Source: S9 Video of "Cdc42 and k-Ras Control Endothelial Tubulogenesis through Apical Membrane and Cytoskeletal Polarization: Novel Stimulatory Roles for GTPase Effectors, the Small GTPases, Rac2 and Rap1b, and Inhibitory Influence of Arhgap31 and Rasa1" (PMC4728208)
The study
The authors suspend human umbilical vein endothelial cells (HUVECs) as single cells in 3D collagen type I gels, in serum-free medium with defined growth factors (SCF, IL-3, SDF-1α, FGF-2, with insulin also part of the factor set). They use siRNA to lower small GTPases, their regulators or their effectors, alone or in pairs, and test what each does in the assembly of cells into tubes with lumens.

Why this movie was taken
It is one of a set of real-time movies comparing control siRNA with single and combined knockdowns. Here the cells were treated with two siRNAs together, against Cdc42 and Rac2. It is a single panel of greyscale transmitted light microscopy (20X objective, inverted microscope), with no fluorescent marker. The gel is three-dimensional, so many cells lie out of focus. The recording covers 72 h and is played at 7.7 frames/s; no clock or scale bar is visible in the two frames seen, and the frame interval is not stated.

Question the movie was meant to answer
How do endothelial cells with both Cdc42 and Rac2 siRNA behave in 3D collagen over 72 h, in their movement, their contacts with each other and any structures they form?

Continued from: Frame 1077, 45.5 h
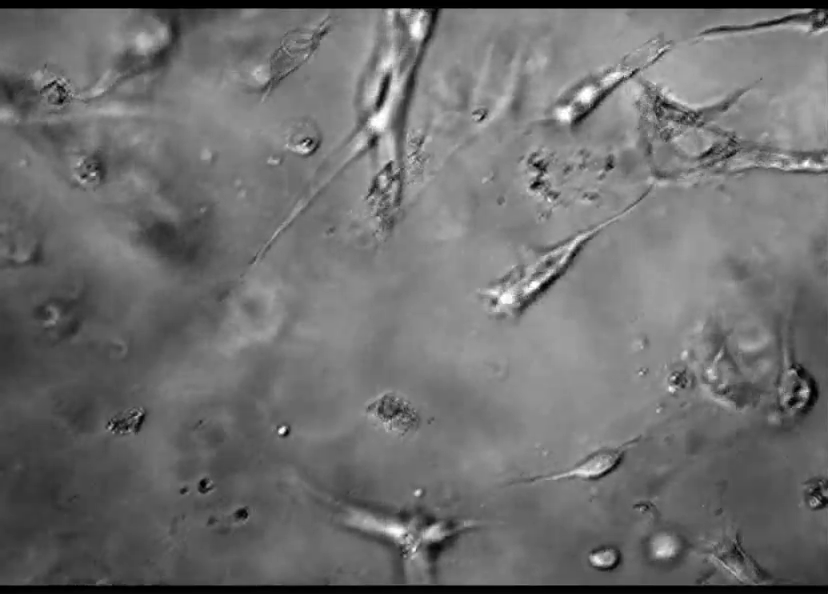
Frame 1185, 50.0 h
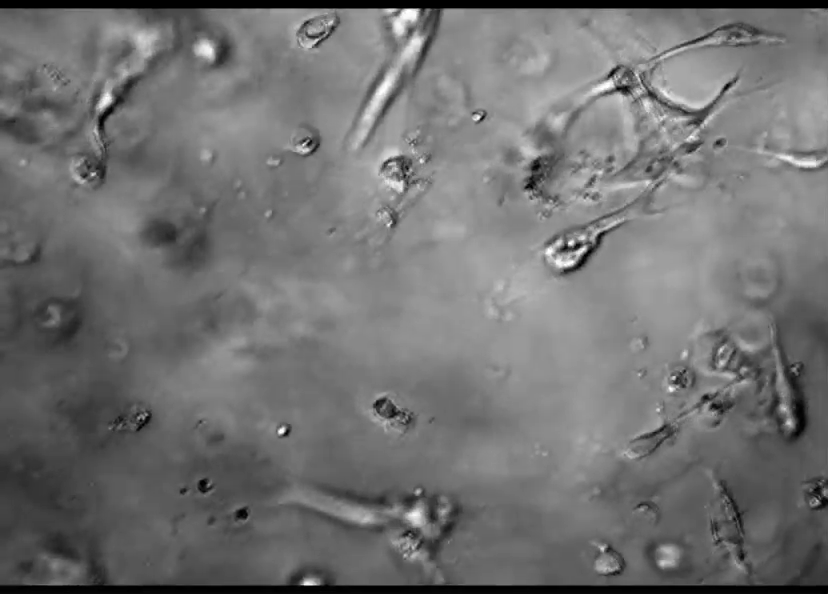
The endothelial cells now link into a small network near the top right, while the main cord loses its second arm and its long tip draws back. The upper strand's end rounds up around 46.2 to 47.0 h, then stretches down to the granular debris by 48.5 h as its middle joins the webbed sheet at a node. The loop encloses open matrix, so it is a mesh rather than a lumen. The right-hand strand parts from the sheet by about 48.5 h.

The central group fans out a two-edged lower end by 48.5 h, then collapses toward its upper process by 50.0 h, leaving a faint remnant. Actomyosin probably hauls the body toward its firmest adhesion. Its rounded, clear interior may be vacuolar.

The main cord's dark slit is gone by 47.7 h, favouring a gap over a lumen. Its tapered tip shortens by several cell widths between 45.5 and 50.0 h and becomes blunt, so its hold on the collagen ahead is probably weakening. Its link to the ragged neighbour thins and is lost by 50.0 h, leaving that cell in rounded clumps.

The lower-right spindle joins nearby cells as a chain by 47.7 h, and an upper-left strand reaches a round cell. No lumen is proven.

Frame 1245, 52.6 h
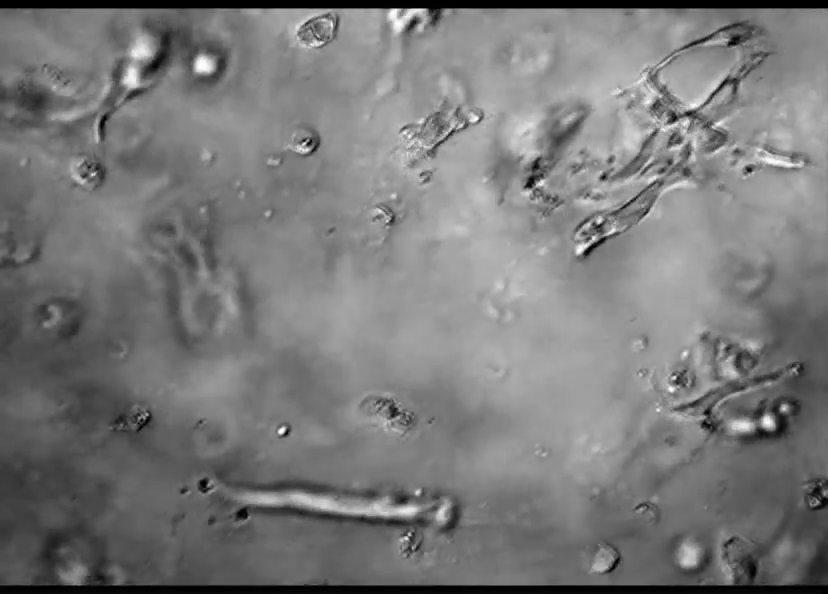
The most durable cord in the field now withdraws almost out of view. The main cord, present since about 17 h, was already shortening; between about 50.0 and 51.8 h it pulls back fast to a ragged clump at the field's edge. Actomyosin contraction after loss of collagen anchorage is likely, though part of it may have moved out of view. No track is visible behind it at first. A faint, out-of-focus process appears from the clump only at about 52.4 h, so this is probably new protrusion rather than a retraction fibre. Its ragged neighbour respreads as a webbed sheet.

The bottom cluster does the reverse: its lobes merge into its arm by about 51.7 h, forming a straight, smooth cord. Its bright middle does not prove a hollow.

Near the top right, two arms close a ring around open matrix. The sheet meets the right-hand strand again at 51.7 to 52.1 h but appears to part from it by 52.6 h, when the strand toward the debris has also detached. The central group flattens into a spindle, losing its clear, rounded interior, which weakens the vacuole reading. The upper-left strand releases its round cell, and two lower-right spindles round up. No lumen is proven.

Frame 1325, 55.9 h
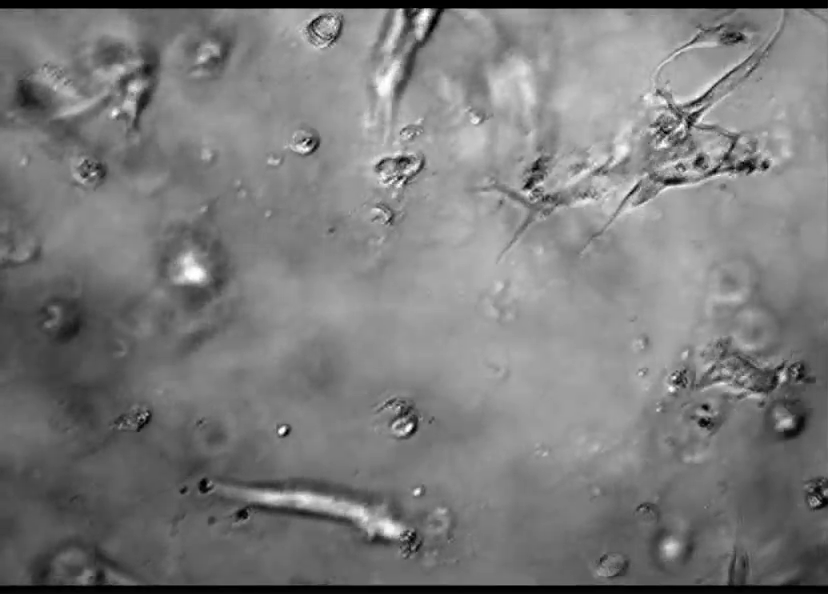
The main cord's retraction proves reversible. The faint process at the field's edge swings sideways and sharpens into a tapered arm by about 53.2 h, then thickens into a broad, two-stranded stem by 55.9 h. It leaves the edge where the old cord did, but runs more steeply, nearer the line of the lost link to the ragged neighbour. Reuse of an existing matrix tunnel could therefore explain quick return near the edge, but is not shown farther out. The ragged neighbour contracts just below the new tip, touching it at most briefly, then rounds up with clear interiors that may be vacuoles.

Near the top right, the network reconnects to the granular debris by about 54.8 h, and sharp processes fan out beyond it, so a living cell is there. An arched process extended at 53.7 h is gone by 55.4 h. The lower spindle draws in, leaving a thin spike, while the right-hand strand rejoins the sheet. The mesh ring opens at its outer end from about 53.5 h, spanned for a time by only a fine thread.

The bottom cord shortens from its free end, leaving a rounded body, perhaps a released cell. The lower-right group clumps, then respreads. No lumen is proven.

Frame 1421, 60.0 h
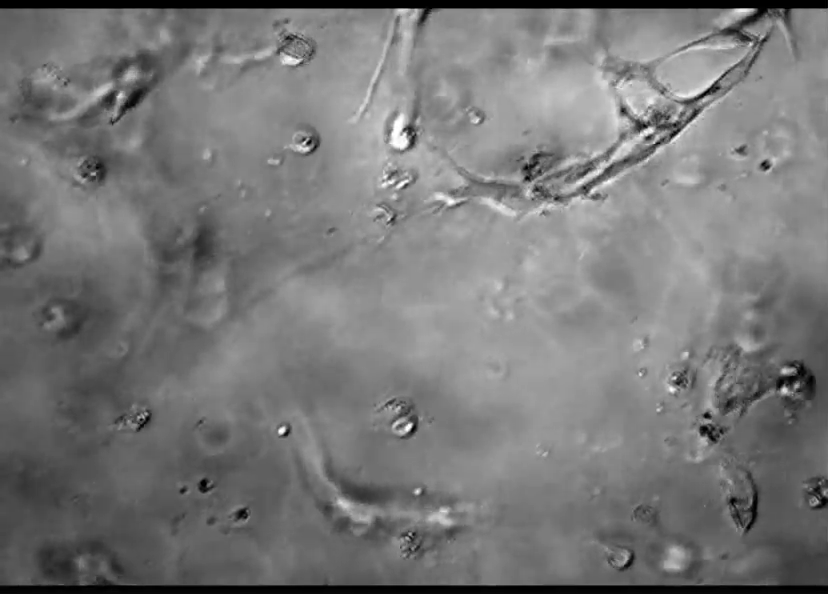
The webbed sheet near the top right consolidates into a cord, the network's clearest gain so far. Its right end pulls in between about 56.2 and 58.6 h, leaving dark granules, while its lower spikes are absorbed. By 60.0 h two long edges run through the node past the granular debris to a forked tip, whose upper prong stretches toward the main cord. Actomyosin tension along anchored ends probably aligns the cells. The open mesh ring closes again by about 58.6 h, and a second, smaller mesh forms beside the node. Both enclose matrix; the parallel edges may be two strands rather than a lumen wall.

A faint, out-of-focus line approaches the forked tip from 58.6 h, perhaps a deeper process or strained collagen.

The main cord's tip reaches its ragged neighbour by about 56.7 h and stays on a bright, rounded body there, while a thin second arm splits off from about 59.3 h. The bottom cord retracts until 57.3 h, then sends an arm out at a new angle. A lower-right spindle briefly joins its group, then shortens. No lumen is proven.

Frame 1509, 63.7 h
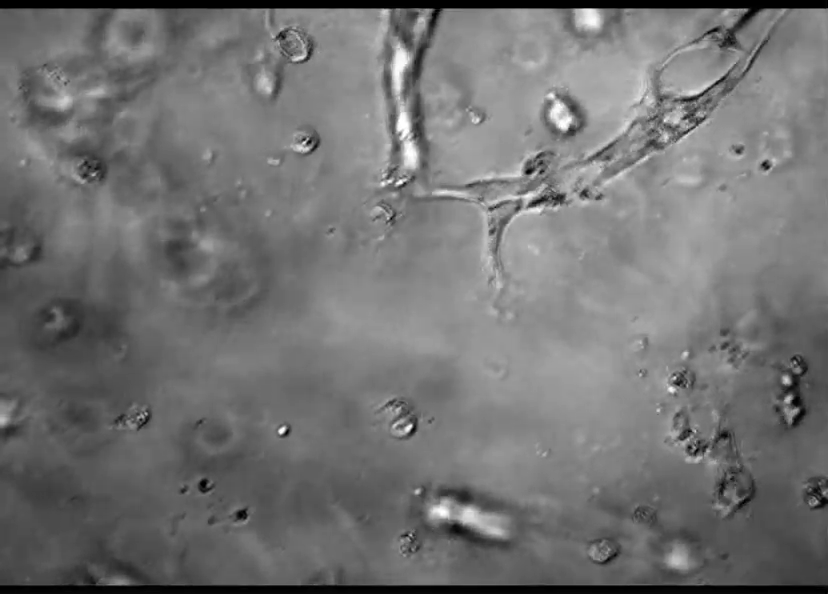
The network's cord compacts, sprouts and begins touching the main cord, so cells with both siRNAs can still branch and make contact late in the assay. Its upper prong lengthens to the main cord's rounded tip and appears to touch it from about 61 to 62.5 h, then lets go and folds in by 63.1 h. Overlap in depth is possible. The main cord's tip then advances and comes up against the lower prong by 63.7 h. From about 60.7 h the network also sends a new arm into open matrix, which reaches a fine, frayed tip by 63.7 h. The smaller mesh closes as the node broadens into one thick cord. Tension probably zips neighbouring strands together while protrusion continues at the free ends.

The main cord's thin second arm is drawn against its stem and lost by about 63.6 h as the cord thickens. Its bright core between dark edges is the most tube-like so far, but a solid, defocused cord could look the same.

The bottom cord reaches sideways until 61.9 h, then collapses into a short rod over the next hour or so. The deep line fades as the out-of-focus cell beside it rounds, favouring a retracting process, though relaxing collagen remains possible. The lower-right sheet breaks into granular clumps, perhaps dying cells. No lumen is proven.

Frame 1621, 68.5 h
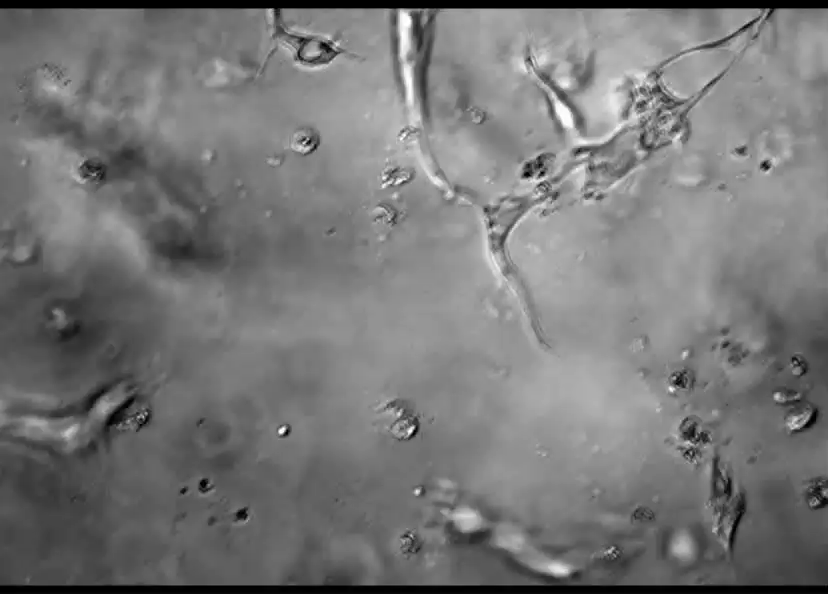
The two largest structures turn their touching tips into a lasting junction, the clearest long-range connection so far, so cells with both siRNAs can still link separate cords late in the assay. The main cord's tip and the network's left prong form one continuous link by about 64.6 h. The prong gives way at about 65 h and the main cord's own tapered process takes its place, faint at its far end until it firmly meets the network's fork at about 66 h. It then thickens and holds to 68.5 h. The network's free arm keeps lengthening, probably by tip traction and matrix proteolysis. A round cell between the cords polarises from about 65 h and reaches the network's upper edge by 68.5 h.

The network's node meanwhile bunches into rounded, granular bodies and its cord turns ragged, so growth at the ends accompanies loosening in the middle.

The bottom rod re-extends, and a strand from the left edge reaches a ragged cell. One lower-right cell cycles between spindle and round, so those clumps were not all dying. The upper-left cell's clear interior may be a vacuole. Joined cords need not share a lumen, and none is proven.

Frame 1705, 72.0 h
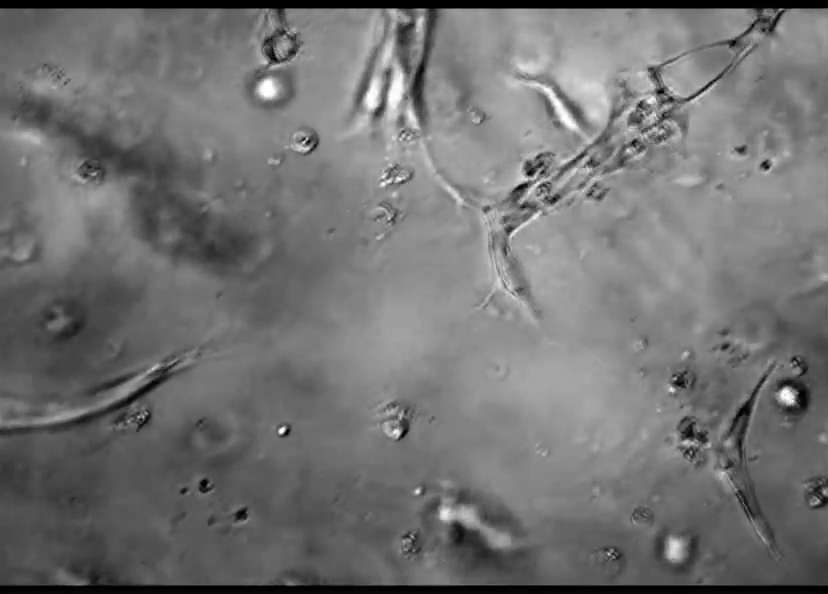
The network's ends are still turning over as the recording closes, but its junctions hold. The free arm lengthens to 71.4 h, then pulls most of the way back by 72.0 h, stopping near a side fork that was already emerging. Failed tip anchorage followed by actomyosin contraction would explain such slow growth and fast loss. The bridge to the main cord thins to a taut thread while that cord's end splays into several strands, suggesting its cells are redistributing under tension.

The network's cord regains long edges with granular bodies between them, so the loosening noted last time was partly reversible; those edges may be separate strands. The polarised cell keeps its contact.

The left-edge strand extends past the ragged cell, so that contact was brief or overlap. A lower-right cell becomes a long spindle, while the bottom rod shortens and the upper-left cell rounds up.

Over 72 h, cells with both siRNAs invade, link and branch, but no lumen is proven. Without a control or knockdown measurement here, the cause stays open.

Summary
Endothelial cells in collagen must invade, adhere to one another and hollow out a shared lumen. Cdc42 and Rac2 belong to the Rho GTPase family that organises the actin and polarity behind these steps, and both are implicated in endothelial lumen formation (PMC7307772). The cells start mostly round and single (0 h), and within 8.5 h several elongate, pair and sometimes separate again. A cluster joins a deeper strand at about 17 h, making one multicellular cord by 18.6 h. This cord loses and regains its tip (27 to 30 h), shortens from 45.5 h, retracts to the field's edge by 51.8 h and grows back by 55.9 h. Other groups repeatedly extend arms and collapse, sometimes within 20 to 30 minutes, probably as actomyosin tension overcomes weak anchorage.

From about 48 h a small meshwork builds near the top right. It consolidates into a cord by 60 h, appears to touch the main cord from about 61 to 62.5 h, links with it again by 64.6 h and holds it from 66 h. At 72 h a taut thread still joins them. Many cells stay round or become granular. Clear interiors and dark slits came and went, and no lumen was proven.

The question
The movie answers this partly. Cells with both siRNAs can move, protrude, touch and build multicellular cords (18.6 h, 52.6 h), and two such structures connect late (61 to 72 h). Contacts are often lost, structures retract and regrow, and by 72 h the field holds a few cords among many isolated cells. The meshes enclose matrix. Bright cores between parallel edges (52.6 h, 63.7 h) could be lumens or solid, defocused cords, so lumen formation is unresolved.

The paper's two control siRNA recordings differ: long connected cords already cross each field by about 18 h, and broad, branched structures fill much of it later. By a rough measure, the largest connected structure makes up about 45 to 90% of the cell-covered area in the controls from 18 h on, but about 17 to 34% here. The single Cdc42 and Rac2 knockdowns vary widely (about 20 to 80%). This supports impaired assembly after the double knockdown. It rests on single fields, perhaps at different magnification, with no protein levels, so it does not establish how the two GTPases combine.

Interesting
1. The main cord retracts, then regrows within a few hours (50 to 55.9 h). Cells may reuse a tunnel they have already cut. Return is clear, but the tunnel is only a guess: no track is visible just after retraction, and the new arm follows the old cord near the field's edge but diverges farther out. Test: image labelled collagen before and after retraction, and add an MT1-MMP inhibitor; regrowth should survive if a tunnel exists.

2. The central group repeatedly collapses and re-extends (31.4 to 36.7 h), suggesting that contraction outpaces anchorage. The cycling is clear, the mechanism is a guess. Test: compare retraction rates with controls, apply low-dose blebbistatin, and image adhesions and myosin.

3. Some cells stay round for most of the recording while others build cords, and the network grows mainly late. Uneven siRNA uptake or protein recovery could contribute, as could death, seeding depth or normal variability. My confidence in any one cause is low. Test: track labelled siRNA and a viability dye, stain single cells for Cdc42 and Rac2 over time, and re-express siRNA-resistant forms.

